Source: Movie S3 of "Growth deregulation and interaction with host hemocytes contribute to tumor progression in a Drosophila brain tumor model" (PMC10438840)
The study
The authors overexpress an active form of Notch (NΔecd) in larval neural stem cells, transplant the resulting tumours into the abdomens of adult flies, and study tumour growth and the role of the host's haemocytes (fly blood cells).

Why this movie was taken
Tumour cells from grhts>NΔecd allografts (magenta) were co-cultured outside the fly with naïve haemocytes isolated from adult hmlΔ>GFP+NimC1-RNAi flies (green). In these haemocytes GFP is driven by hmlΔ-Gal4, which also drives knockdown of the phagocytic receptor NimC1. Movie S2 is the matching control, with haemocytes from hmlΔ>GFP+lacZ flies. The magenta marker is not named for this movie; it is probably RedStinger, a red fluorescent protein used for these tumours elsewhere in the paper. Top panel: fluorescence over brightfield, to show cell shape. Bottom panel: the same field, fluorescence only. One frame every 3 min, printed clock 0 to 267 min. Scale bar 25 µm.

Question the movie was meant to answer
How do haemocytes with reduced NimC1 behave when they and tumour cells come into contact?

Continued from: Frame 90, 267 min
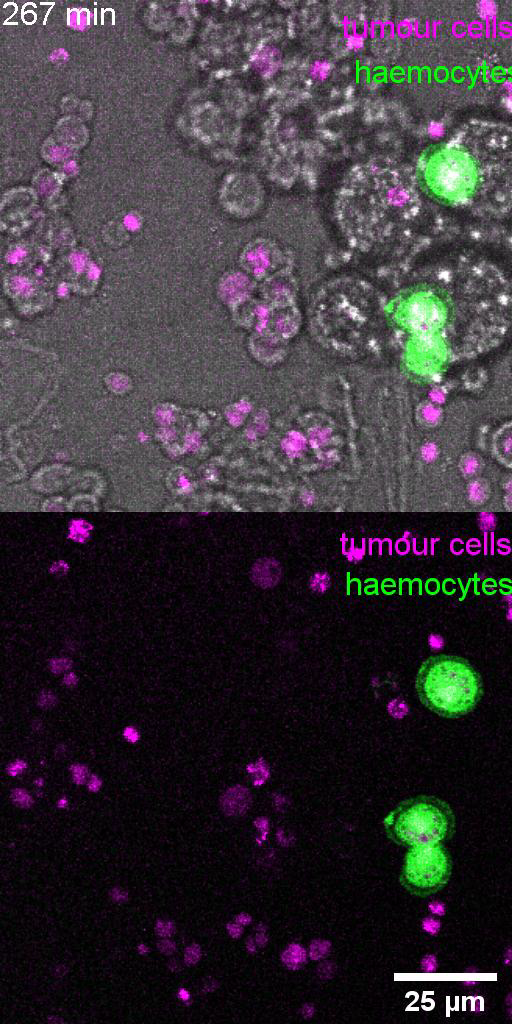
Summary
Adult plasmatocytes normally bind targets through surface receptors and close actin-driven membrane around them. Here, NimC1-knockdown haemocytes spread and touched one another, but swallowed little. At 0 min three GFP-filled bodies (one two-lobed, perhaps two cells) sat on large host cells, probably fat body, and two touched tumour material. Between 6 and 9 min one haemocyte took in a small compact body, which then moved about 4 µm inward, faded and was last traceable at about 111 min. All three spread thin lamellae within the first 30 min, without crawling. Two neighbours touched by a thin spike at 18 min and stayed linked or nearly linked, most strongly from about 96 to 159 min, until about 192 min. A ring-like tumour body stayed at one haemocyte's edge without being enclosed. That haemocyte retracted its fringe from 162 min, dimmed in steps and lost its GFP between 201 and 207 min, probably by rupture, yet the ring-like body stayed. The others remained spread to 267 min. Most tumour cells drifted past or clumped elsewhere.

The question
The movie answers this partly. NimC1-knockdown haemocytes can lie against tumour material for hours, but I saw no whole tumour cell engulfed. The compact body, outside at 0 to 6 min and within the GFP outline from 9 min, suggests some uptake persists, though one optical plane cannot prove it. Small marker-positive, GFP-poor spots in the haemocytes may be further cargo. The ring-like body remains unenclosed at 27, 75 and 171 min. Its persistence at 267 min, after its haemocyte was lost, shows that long contact need not mean haemocyte adhesion. In Movie S2, control haemocytes put out long, mobile processes, and one encloses a tumour nucleus between 27 and 30 min and keeps it to 357 min, ringed by GFP. The knockdown cells show rounder outlines, short spikes and no such enclosure. In larval haemocytes, complete NimC1 loss reduces spreading and uptake of beads and yeast particles (PMC6852320), which would fit. Yet few tumour cells made firm contact here, so weak capture could also reflect lack of encounters. More cells and confirmed knockdown are needed.

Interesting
1. The haemocyte's GFP loss (halved at 204 min, gone by 207 min) suggests lytic death, and the fringe collapse at 162 min may be its first sign. I am fairly confident the cell ruptured, but not why. A membrane-impermeant DNA dye would mark rupture; haemocytes cultured alone, with and without knockdown, would test whether tumour cells or imaging contribute.

2. The compact body's marker falls by more than half between 36 and 57 min as it moves deeper, while a free tumour body keeps its brightness, so bleaching is unlikely. This could be phagosomal digestion, but a change of plane is possible, so confidence is moderate to low. Z-stacks with a lysosomal dye, with and without blocked acidification, would separate these; Draper knockdown would test a compensating receptor.

3. Haemocytes bridge to each other while ignoring a tumour body 1 to 2 µm away for most of the movie. They may favour one another or the host-cell surface, or that tumour body may lack an "eat me" signal. The proximity is clear; the preference is a guess. Counting protrusions toward haemocytes, live tumour cells and annexin V-positive tumour cells, without host tissue, would test it.

